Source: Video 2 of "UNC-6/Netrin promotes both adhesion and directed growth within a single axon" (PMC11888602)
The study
The authors film axons growing in living, anaesthetised C. elegans larvae and test what the guidance cue UNC-6/Netrin, its receptor UNC-40/DCC and related genes do in growth cone behaviour. One model is PDE, a neuron born after hatching whose axon normally joins the ventral nerve cord.

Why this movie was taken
It shows PDE axon outgrowth in an unc-40(e1430) null mutant, for comparison with wild type. It is a single greyscale panel of an L2 larva. The membrane marker, mCherry-PH driven by the lin-32 promoter, labels PDE; the paper's wild-type example also shows labelled PVD neuron and PDE sheath and socket glia, so not every bright outline need be PDE. Spinning-disk confocal, one image every 3 min; the printed clock runs from 0 to 174 min. Scale bar 5 µm. The frames carry no orientation label; ventral is probably down. A red circle is drawn on the first frame; the paper does not explain it.

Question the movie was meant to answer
Without UNC-40, where does the PDE axon emerge, and how do its growth cone and branches behave over time?

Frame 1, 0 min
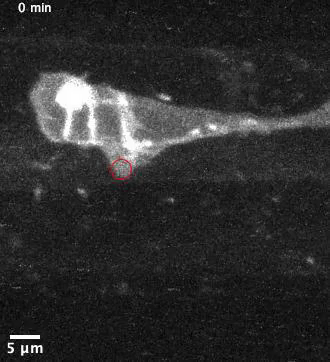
The V5 lineage has produced a lateral cluster of sister cells, the postdeirid, and the PDE neuron within it is about to build, or is already beginning to build, its axon. PDE normally sends a ciliated dendrite dorsally to the cuticle, wrapped by sheath and socket glia, and an axon ventrally to the nerve cord. UNC-6/Netrin, secreted by ventral cells, is known to guide such axons through UNC-40/DCC, which couples the cue to actin regulators; in the HSN neuron, UNC-40 also concentrates on the ventral side before outgrowth (PMC4198195). Here UNC-40 is missing, so the movie tests whether PDE can still choose an exit site and keep its growth cone directed.

Several cells are packed side by side, and mCherry-PH, a membrane label, shines along their shared borders where two membranes abut. The very intense mass on the presumed dorsal side may be membrane folded where dendrite and glia meet. One cell tapers into a long process along the body; in this study's wild-type film a cell in the same place, probably PVD, grows such a process only after the PDE axon has left. Beneath the cell next to it, where the wild-type axon also leaves, a broad, faint bulge about 5 µm long, marked by the circle, protrudes ventrally. It could be the nascent axon or just part of a cell body. No slender axon extends beyond it, although one pressed along the tapering cell would be hidden in that cell's ventral border.

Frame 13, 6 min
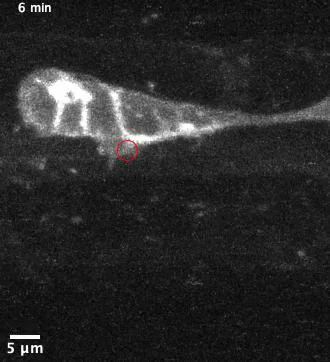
The ventral side of the cluster is remodelling its first protrusion while membrane also accumulates along the tapering cell, so PDE's outgrowth, if this is PDE, is exploratory and may have more than one front. The broad bulge keeps its form at 3 min. By 6 min most of it has faded or drawn back, leaving a small knob and a faint, thin spike that reaches about 5 µm below the cells. A likely cause is a broad, actin-filled protrusion retracting in part while a filopodium-like finger remains or extends. If so, the machinery for pushing out membrane works without UNC-40, and what may be lost is its stabilisation at one site. A small change of focal plane could also thin the bulge.

At 3 min the tapering cell's ventral border has become continuously bright for about 15 µm from its corner, roughly 1.5 times its earlier level in the middle of that stretch, as if a second membrane such as an axon lay against it; focus could contribute. By 6 min a faint nub 1-2 µm deep has appeared beneath the far part of this border. The circle has moved toward the corner where the border begins, so it is a repositioned mark. No separate axon shaft is visible.

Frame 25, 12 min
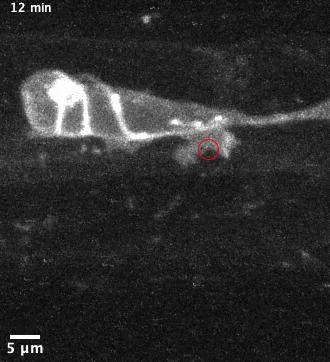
Protrusive activity is now strongest beneath the narrowing part of the tapering cell, about 15 µm from the first bulge, so the outgrowth has either changed exit site or crept along its neighbour. The first site flattens from its spike into a short triangular skirt at 9 min and a low bump by 12 min. Meanwhile the small nub of 6 min has become a broad outgrowth by 9 min, and by 12 min it is two-lobed, about 10 µm wide and 5 µm deep, like a lamellipodium and not yet an axon.

A bright border links the two sites for most of the distance. This fits a thin axon hidden against the tapering cell, with the new outgrowth as its growth cone, so the cone would have travelled along the body before turning ventrally. Alternatively, without UNC-40, actin assembly flares and fades at successive places because nothing holds it at one spot, or the two outgrowths belong to different cells. Both sites face ventrally, so another cue may still bias direction, perhaps through SAX-3, whose loss misguides about 40% of PDE axons (PMC3680500).

The membrane spots beside the new site increase from one to three and could be vesicles or folds. The circle has moved to this outgrowth, so it probably marks the active protrusion.

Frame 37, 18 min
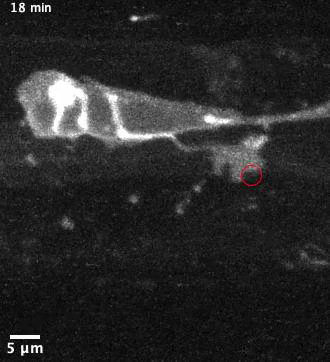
The second outgrowth now looks like a growth cone, joined to the cluster by a thin neck, so an axon has formed without UNC-40. At 15 min a thin shaft has already peeled away from the tapering cell's ventral border, leaving a dark gap, and it bears a ventral filopodium about 6 µm long, while the cone is still joined to the cell's narrow end. By 18 min the filopodium and that broad attachment are gone, and a neck about 7 µm long runs from the cell's bright ventral border to a fan about 9 µm wide with blunt ventral lobes.

The cone has shifted about 6 µm in 6 min, more lengthwise than ventrally, as might happen if protrusion is vigorous but weakly steered. A knob still reaches back toward the tapering process.

This weakens the idea of a second exit site. Where the neck has peeled away, the tapering cell's border drops to roughly half its earlier brightness, while nearer the cluster it stays bright, as expected if two abutting membranes, cell and axon, had made it bright. The axon therefore probably runs along this neighbour from nearer the cluster before leaving it. A detaching protrusion of the tapering cell would look similar. The circle now sits at the cone's ventral edge, so it probably tracks the leading edge.

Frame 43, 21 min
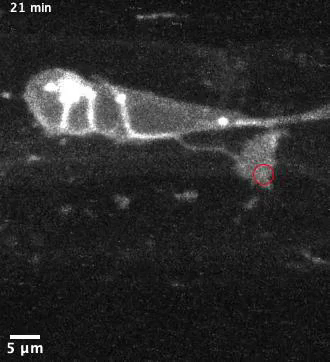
The axon is lengthening behind its growth cone, which still travels mostly along the body rather than toward the presumed ventral cord. The neck grows from about 7 to 10 µm in 3 min while the fan's near-side lobe disappears, as if the rear of the cone is being narrowed into new axon shaft. This supports the reading that it is an axon and weakens the idea of a detaching protrusion of the tapering cell.

The cone itself becomes a more compact wedge, about 8 µm wide and 9 µm from dorsal to ventral. Allowing for a cluster drift of about 1 µm, it advances roughly 2 µm lengthwise, while its ventral edge gains only about 1 µm. Its dorsal corner still reaches toward the tapering process, and may be touching it. Without UNC-40, dorsal membrane may not be withdrawn efficiently in favour of ventral protrusion, or adhesion to that process may be steering the cone. The first exit site stays nearly flat.

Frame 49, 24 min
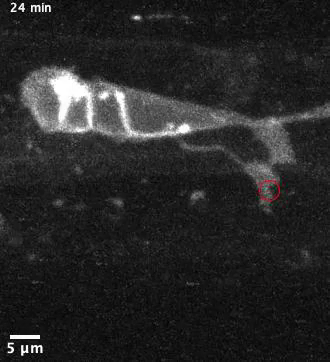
The growth cone is being pulled between two directions: it splits into a dorsal and a ventral arm, and the ventral arm now makes real ventral progress. The wedge of 21 min has become two lobes joined by at most a narrow bridge. One, about 5 µm wide, broadly meets the tapering cell's process. The other continues from the axon shaft, and its tip reaches about 4 µm further ventrally than the wedge did. This weakens my view that the cone travels mainly lengthwise.

Without UNC-40, competing protrusions may persist because none suppresses the others, while another cue such as SLT-1 could still favour the ventral one. Alternatively, the dorsal lobe belongs to the tapering cell and had only overlapped the cone; its broad attachment revives that possibility.

The shaft stays thin and about 11 µm long. The bright membrane spot lies about 6 µm closer to the cluster, perhaps a vesicle carried back along the border, though it could be a different one.

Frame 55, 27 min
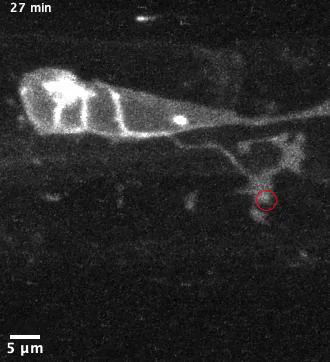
The dorsal lobe has let go of the tapering cell's process yet stays joined to the ventral arm, so it is a branch of the same growth cone. This corrects my revived idea that it belonged to the tapering cell: a gap of about 2 µm now separates them, and a clear bridge links the lobe to the arm.

The freed lobe is not simply collapsing. It has become ragged and carries a thin branch, about 9 µm long, running back toward the cluster. This could be new outgrowth, or membrane left behind as the lobe peeled off. Meanwhile the ventral arm narrows, bears a short side spike and advances about 1.5 µm, so ventral progress coexists with misdirected branches. Without UNC-40, actin assembly is probably not confined to one side, though some ventral bias remains.

The shaft is stable. The bright spot now lies inside the tapering cell, favouring a vesicle over a border fold. The circle sits behind the ventral tip, so it may track the cone's body rather than its edge.

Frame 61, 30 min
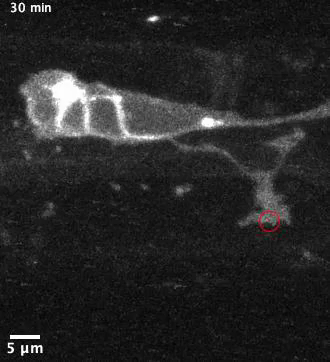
The growth cone is shifting its membrane into the ventral arm, so the competition between its branches is tilting ventrally even without UNC-40. The narrow arm and faint ventral knob of 27 min have become a thick stalk ending in a fan about 8 µm wide, with a slender finger on the cluster side and a blunt lobe opposite. The ventral limit barely advances, so this is mainly filling out and sideways spreading, probably by actin-driven protrusion that is still poorly focused.

Meanwhile the dorsal lobe loses most of its bulk, its bridge thins, and the knobbed branch running back toward the cluster is largely gone, leaving a short point. That branch was therefore transient, whether outgrowth or trailing membrane. The dorsal lobe has not fully retracted.

The axon shaft persists. The bright spot in the tapering cell moves about 4.5 µm toward its process; if it is the same vesicle, its transport has reversed. The circle returns to the fan's ventral edge, again favouring leading-edge tracking.

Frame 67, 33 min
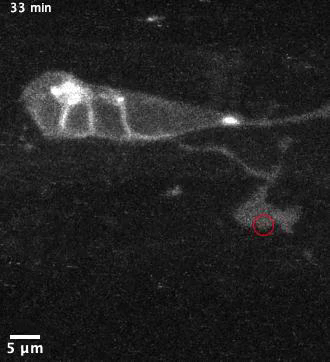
The growth cone has now put most of its membrane into the ventral arm, but there it spreads along the body instead of moving toward the presumed cord. The fan widens from about 8 to 11 µm and splits into two broad lobes, while its ventral limit gains only about 1 µm. The finger on the cluster side has been filled in or replaced by one lobe, as happens when branched actin spreads a lamella. Without UNC-40, protrusion probably stays active but is poorly confined to the ventral edge.

Behind the fan, the thick stalk narrows to about 1.5 µm, which looks like consolidation into axon shaft. The dorsal lobe shrinks to a knob about 2 µm wide on a thin thread, so it continues to withdraw; UNC-40 is not essential for removing a misdirected branch.

The shaft persists, although its link to the cluster is fainter, perhaps because of focus. Allowing for drift, the bright spot moves about 2.5 µm further toward the process, consistent with continued vesicle transport.

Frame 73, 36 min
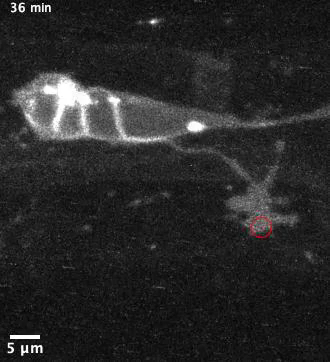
The growth cone has broken its two broad lobes into several lateral fingers, so it is still exploring along the body instead of concentrating protrusion ventrally. Its span stays at about 11 µm and its ventral limit gains less than 1 µm. Opposed fingers now project from both sides, as if lamellar membrane were receding between filopodium-like bundles. Without UNC-40, protrusive sites probably turn over all around the cone.

The stalk did not consolidate into shaft as I suggested: fan membrane now fills it up to the fork, which has moved about 2 µm ventrally. The dorsal branch's knob narrows but its tip holds position, and its thread is longer, about 8 µm. Its withdrawal has therefore stalled, perhaps because the tip is anchored.

The shaft again meets the cluster's ventral border, so the earlier fading was probably focus; the cluster's membranes look sharper too. The bright spot moves back about 5 µm toward the cell body, consistent with bidirectional vesicle transport.

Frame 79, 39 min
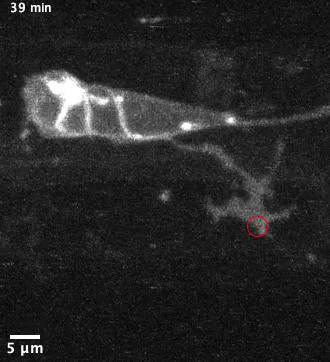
The growth cone is redistributing membrane sideways again, now mostly into an arm pointing back toward the cluster, so it gains no ventral ground. That arm lengthens by about 3 µm and forks at its tip. On the opposite side, two fingers are reduced to one thin one. The cone's span grows to nearly 15 µm while its ventral limit stays put, which fits protrusion that remains active without UNC-40 but is not confined to the ventral edge.

Between the fork and the fan, the stalk has narrowed again, while the axon shaft leading to it looks thicker, perhaps from membrane supplied forward or returned by shrinking branches. The dorsal branch has lost its knob but not its length, so it is thinning rather than shortening, which supports an anchored tip.

The tapering cell now holds two bright spots, one near the old position and one at the base of its process; a vesicle may have split or a second one arrived, so my single-vesicle tracking is unreliable. A bright tongue extends from the dorsal mass, possibly dendrite or glial membrane remodelling, though focus also changed.

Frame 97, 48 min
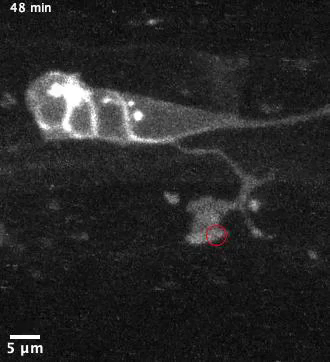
The growth cone has changed leading branches: it moves most of its membrane into an arm heading back toward the cluster, so its front reverses along the body while gaining only about 1.5 µm ventrally. The cone first gathers into a compact body by 42 min and forks into two ventral arms by 45 min. By 48 min the cluster-side arm has swollen into a lobe about 7 by 8 µm, while its rival has thinned. Without UNC-40, branches can still compete and one can win, but the winner is probably not reliably the most ventral one.

The dorsal branch holds its tip until 42 min, then shortens from about 9 to 5 µm and swings away from the tapering cell. This fits release of the anchor I proposed. The shaft's earlier thickening was temporary; it is now slim, consistent with membrane passing forward into the lobe.

In the tapering cell, the large spot travels about 11 µm toward the cluster after 42 min, probably vesicle transport. The circle jumps to the new lobe, so it follows whichever protrusion leads ventrally.

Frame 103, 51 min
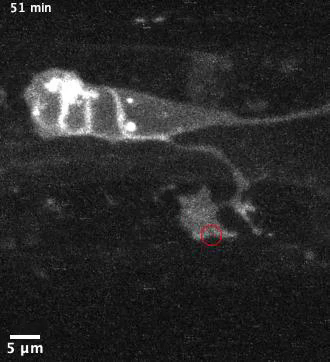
The growth cone is still divided between two ventral arms, and the branch that was winning is now losing its link to the axon. The cluster-side lobe stays broad, but its bridge to the stalk has thinned to a barely detectable thread, perhaps partly through focus. Allowing for about 1 µm of drift, the lobe gains no ventral ground. Instead it puts out a short dorsal spike and a roughly 3 µm finger along its ventral edge, pointing toward the rival arm. Protrusion therefore remains multidirectional without UNC-40, even within one lobe.

The rival arm persists and brightens near its base, while the distal shaft thickens. Membrane may be draining back through the narrowing bridge, or arriving from the cell body. Either way, I was too quick at 48 min to suggest that one branch had won.

In the tapering cell, the large spot moves about 2 µm ventrally along the cell border, as a transported vesicle might; nothing shows it entering the axon.

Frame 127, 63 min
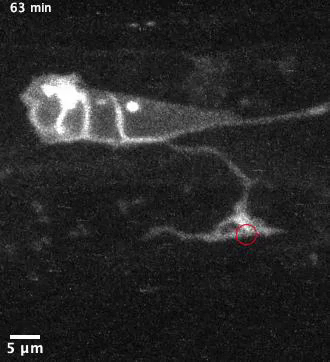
The growth cone stops advancing ventrally and flattens against an apparent line, turning into an anvil with arms in both directions along the body. Its link to the cluster-side lobe is distinct again by 54 min, so my concern that the lobe was being cut off was wrong. The lobe and the rival arm then meet at their ventral ends, enclosing a gap by 57 min. By 60 min most of the lobe's dorsal membrane has been lost or drawn in. At 63 min membrane is concentrated beneath the stalk, with a thin arm about 15 µm long toward the cluster and a shorter opposite spike.

The ventral limit has stayed about 17 µm below the cluster since 48 min. PDE's cone in this study's wild-type film also halts, about 12 µm below its cells, and spreads 10 µm or more in both directions along the body. The anvil by itself is therefore not a sign of missing UNC-40; a barrier such as a muscle edge, present in both animals, is a plausible cause. The dorsal branch is now only a nub.

In the tapering cell, the large spot probably travels about 6 µm dorsally after 57 min and may fuse with the smaller one, leaving a single spot.

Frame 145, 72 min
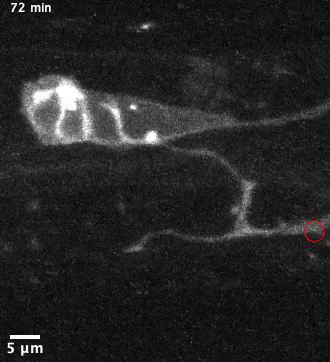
The axon has become a T, with two arms growing in opposite directions along the body, so membrane addition continues while progress toward the presumed ventral cord remains small. The arm pointing away from the cluster was a short spike at 63 min. It lengthens by at least 7-8 µm and leaves the field by 72 min, with a broad, ragged distal part that suggests the active growth cone has moved there. The cluster-side arm lengthens by about 4 µm, and its tip dips about 2 µm ventrally. As the central fan thins to a narrow junction, its membrane probably feeds the arms and the thickened stalk. Without UNC-40, neither arm has suppressed the other; a ventral barrier or a longitudinal track could also channel them this way.

In the tapering cell, the large spot separates from the smaller one by 66 min, so they had overlapped rather than fused. It then travels about 6 µm to the ventral border, near the axon's apparent exit, consistent with vesicle transport.

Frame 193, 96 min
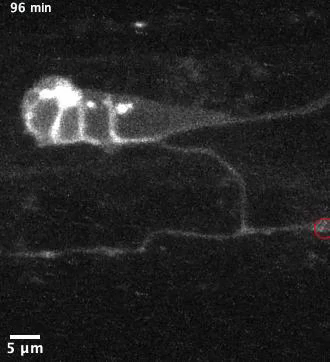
The axon is building two opposite branches along the body while ventral progress has all but stopped. The cluster-side arm grows slowly until about 84 min, then much faster: it adds roughly 20 µm in all and reaches or nearly reaches the field edge by 96 min, while its level changes by less than 1 µm. Its fixed step and thin, straight distal stretch suggest consolidated axon behind a tip following a longitudinal track, perhaps a muscle edge or nerve. Without UNC-40, nothing evidently redirects it ventrally.

The opposite arm's broad, ragged cone moves outward after 78 min, leaving thin shaft and a fuzzy patch at the field edge. The stalk slims and the dorsal nub disappears, as expected if protrusion ends there and membrane passes into the arms.

A faint bump, about 2 µm deep, persists beneath the cluster from 84 min, possibly renewed protrusion near the first exit site. The circle stays with the opposite, less ventral cone, so my 48 min reading of it as following the ventral leader was wrong.

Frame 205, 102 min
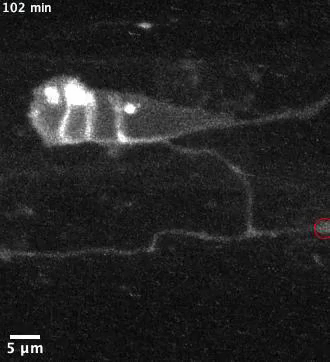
PDE now has a stable T-shaped axon, and its active ends lie at or beyond the field edge. The junction and the step in the cluster-side arm move only with the roughly 1 µm drift of the cluster, which supports consolidation, and nothing has turned ventrally without UNC-40. The swellings along the cluster-side arm's distal stretch persist weakly at 99 min and even out by 102 min, while a brighter patch appears at the field edge. This could be membrane moving toward the tip, though local flattening is also possible. The opposite arm's shaft looks fainter and its fuzzy end brighter, but the clipped view hides any advance. Slight thickening at the stalk's bend may be cargo or brief local protrusion.

In the cell beside the tapering one, a dorsal spot disappears as one appears about 6 µm away at the ventral border, then merges with or vanishes beside the bright corner. Vesicle transport is plausible. The faint bump nearby has not lengthened. Part of the dorsal mass separates by 102 min, perhaps dendrite or glial remodelling, or focus.

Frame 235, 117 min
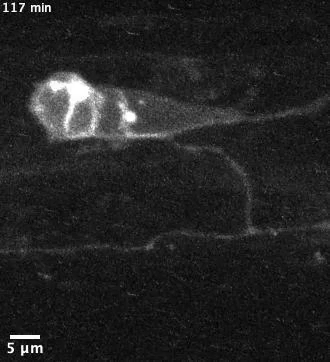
The main axon is consolidating while its growing ends continue out of view, and a possible second process starts beneath the cluster. The opposite arm's swollen end is still at the field edge at 108 min and has faded by 111 min, leaving continuous shaft, so its cone has probably moved on. The circle is gone by 108 min. The stalk's angular bend relaxes into a smooth arc, as expected if tension from the advancing ends straightens the shaft, while the cluster-side arm's steep step only begins to soften. The junction holds, and no branch turns ventrally without UNC-40.

The faint bump stays short until a dim patch appears beside it at 114 min. At 117 min a brighter strand about 6 µm long runs from it along the underside of the cluster. It could be an ectopic PDE branch or a neighbouring cell's process, and one frame cannot exclude focus. A fainter line closer to the field edge is already present at 111 min and may be background or an older process.

In the tapering cell, the large spot moves about 2 µm toward the ventral border while the bright corner there fades after 111 min, plausibly membrane trafficking. The dorsal mass rejoins by 111 min, so its earlier separation was not lasting.

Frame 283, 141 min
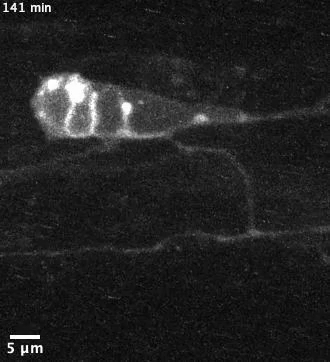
A second process grows out from the bump beneath the cluster and reaches the field edge, while the main T-shaped axon stays consolidated. Its front is about 6 µm from the bump at 117 min, 10 µm at 120 min and 14 µm at 123 min. At 126 min a growth-cone-like swelling about 6 µm long lies near the field edge, roughly 17 µm out, so the process advances at about 1.2 µm/min, similar to the main axon's arms. By 129 min the swelling has gone, a second broad patch sits beneath the cluster, and from 132 min a thin strand sloping gently ventrally joins bump and edge, as expected if shaft forms behind a cone that has moved on. Membrane passing along a process already there, or a change of focus, could contribute. It may be an ectopic PDE neurite, formed because without UNC-40 a second exit site was not suppressed, or the neurite of a neighbour such as PVD.

The axon's junction holds, and neither arm turns ventrally. The cluster-side step relaxes further, consistent with tension.

In the tapering cell, the large spot rises dorsally by 123 min, drops about 6 µm by 129 min, then returns to the cell border. Two further spots appear at the base of its process by 135 min and persist, probably membrane cargo. At 141 min the dorsal mass looks divided, which could be focus.

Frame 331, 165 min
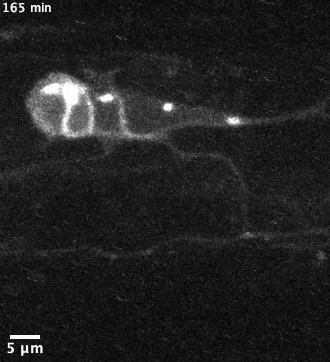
The PDE axon holds its T shape and gains no clear ventral branch, so without UNC-40 its misrouted arms look stable. The junction moves only about 1 µm, roughly with the cluster. Lower down, the stalk dims gradually, which could be thinning, bleaching or focus. The cluster-side arm keeps a shallow wave, so tension has not pulled it straight.

The second process persists and now leaves the cluster through a distinct ventral neck about 3 µm long before bending along the body. This favours a real neurite over a passing focus effect, but not whether PDE made it.

A faint ventral-opposed tuft appears above the middle cell by 144 min and looks forked by 165 min, possibly dendrite or glia growing dorsally. In the tapering cell, the large spot leaves the border by 144 min, pauses, then moves several micrometres toward the process after 159 min. I overstated the persistence of two spots at the process base: usually only one is clear. The middle cell gains its own dorsal spot, plausibly membrane cargo.

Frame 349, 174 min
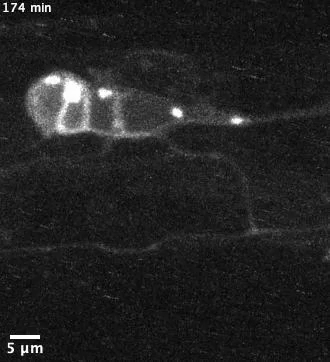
PDE's T-shaped axon keeps its layout to the end of the film, so the misrouting seems to be consolidated. Relative to the cluster, the junction shifts by about 1 µm, no more than it has wandered since it formed, and neither arm turns ventrally. The lower stalk looks slightly more distinct from 168 min, so at least part of its earlier dimming was focus. The cluster-side arm keeps its wave.

The second process remains but is faint by 174 min, so its origin and fate stay open. The dorsal tuft loses its fork by 168 min, so I cannot claim that it was growing. In the tapering cell, the large spot shifts about 2.5 µm toward the process, mostly after 171 min, consistent with vesicle transport.

Without UNC-40, this axon still emerges from the ventral side and makes some ventral progress before its cone divides and extends in opposite directions along the body. In this study's wild-type film the cone also pauses and spreads both ways, but a new ventral protrusion leaves the pause level after about an hour and nears the presumed cord by about 100 min. Here none leaves it for two hours. UNC-40 may therefore help restart ventral growth at this level, though one animal of each kind cannot prove it.

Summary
A PDE axon, if PDE is correctly identified, is built by membrane pushed out at a growth cone and stabilised behind it as shaft. UNC-6 normally helps bias that protrusion through UNC-40. Without UNC-40, the cluster first shows a broad ventral bulge (0 min) that flattens by 12 min, while an outgrowth about 15 µm away along the neighbouring tapering cell starts as a nub at 6 min. This becomes a growth cone on a thin shaft by 15-18 min. The cone moves partly along the body, then splits at 24 min into a dorsal and a ventral arm. The ventral arm gains most of the membrane by 33 min and puts out lateral fingers (36-39 min). Ventral advance nearly stops from about 45 min, some 17 µm below the cluster. The cone flattens into an anvil by 63 min and resolves into two opposite arms by 72 min, both near or beyond the field edge by 96 min. The T-shaped axon then persists to 174 min, while a second process grows from beneath the cluster to the field edge (117-126 min) and remains, faintly, to the end.

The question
The movie answers this partly. The axon emerges on the ventral side and separates from the tapering cell's border (15-24 min), so UNC-40 is not essential for ventral emergence here. That border is bright to about 15 µm from the cluster at 3 min and loses about half its brightness where the shaft peels away, so the axon probably ran along this neighbour first. The exact exit is still hidden, and the early bulge may belong to another cell. In this study's wild-type film the axon instead drops straight down from beneath the cluster. Growth cone behaviour is clearer: protrusions form in several directions, branches compete and some retract (24-48 min), and two opposite arms finally persist (63-174 min). No arm is seen to reach the ventral cord, but both leave the field. The wild-type cone also pauses and spreads both ways, so the anvil itself does not require loss of UNC-40; the difference is that wild type resumes ventral growth. One animal of each kind cannot establish which differences are consistent.

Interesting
1. The cone halts at one level and never leaves it ventrally (45-174 min). The wild-type cone halts about 12 µm below its cells from about 24 min, then sends a new ventral protrusion from about 60 min that nears the presumed cord by about 100 min. I am confident of both shapes, not of the cause: a common barrier may be crossed only with UNC-40. Co-labelling body-wall muscle, and counting crossings in many animals of each genotype, would test this.

2. A second process grows from near the first bulge at about 1.2 µm/min, with a growth-cone-like swelling at its front (126 min). It could be an ectopic PDE neurite from a reused exit site, or a process of PVD or another neighbour. I am fairly sure it exists and extends, but unsure of its owner. A PDE-specific dat-1 reporter, or photoconversion of one cell, would decide.

3. The dorsal branch thins while its tip stays put (36-42 min), then shortens by about 4 µm by 48 min, is a nub at 63 min and is gone by 96 min. This suggests anchorage followed by release, with branch removal possible without UNC-40. I am moderately sure, since focus could hide the tip. Faster imaging of F-actin and adhesion proteins, and laser-cutting the branch to look for recoil, would test it.

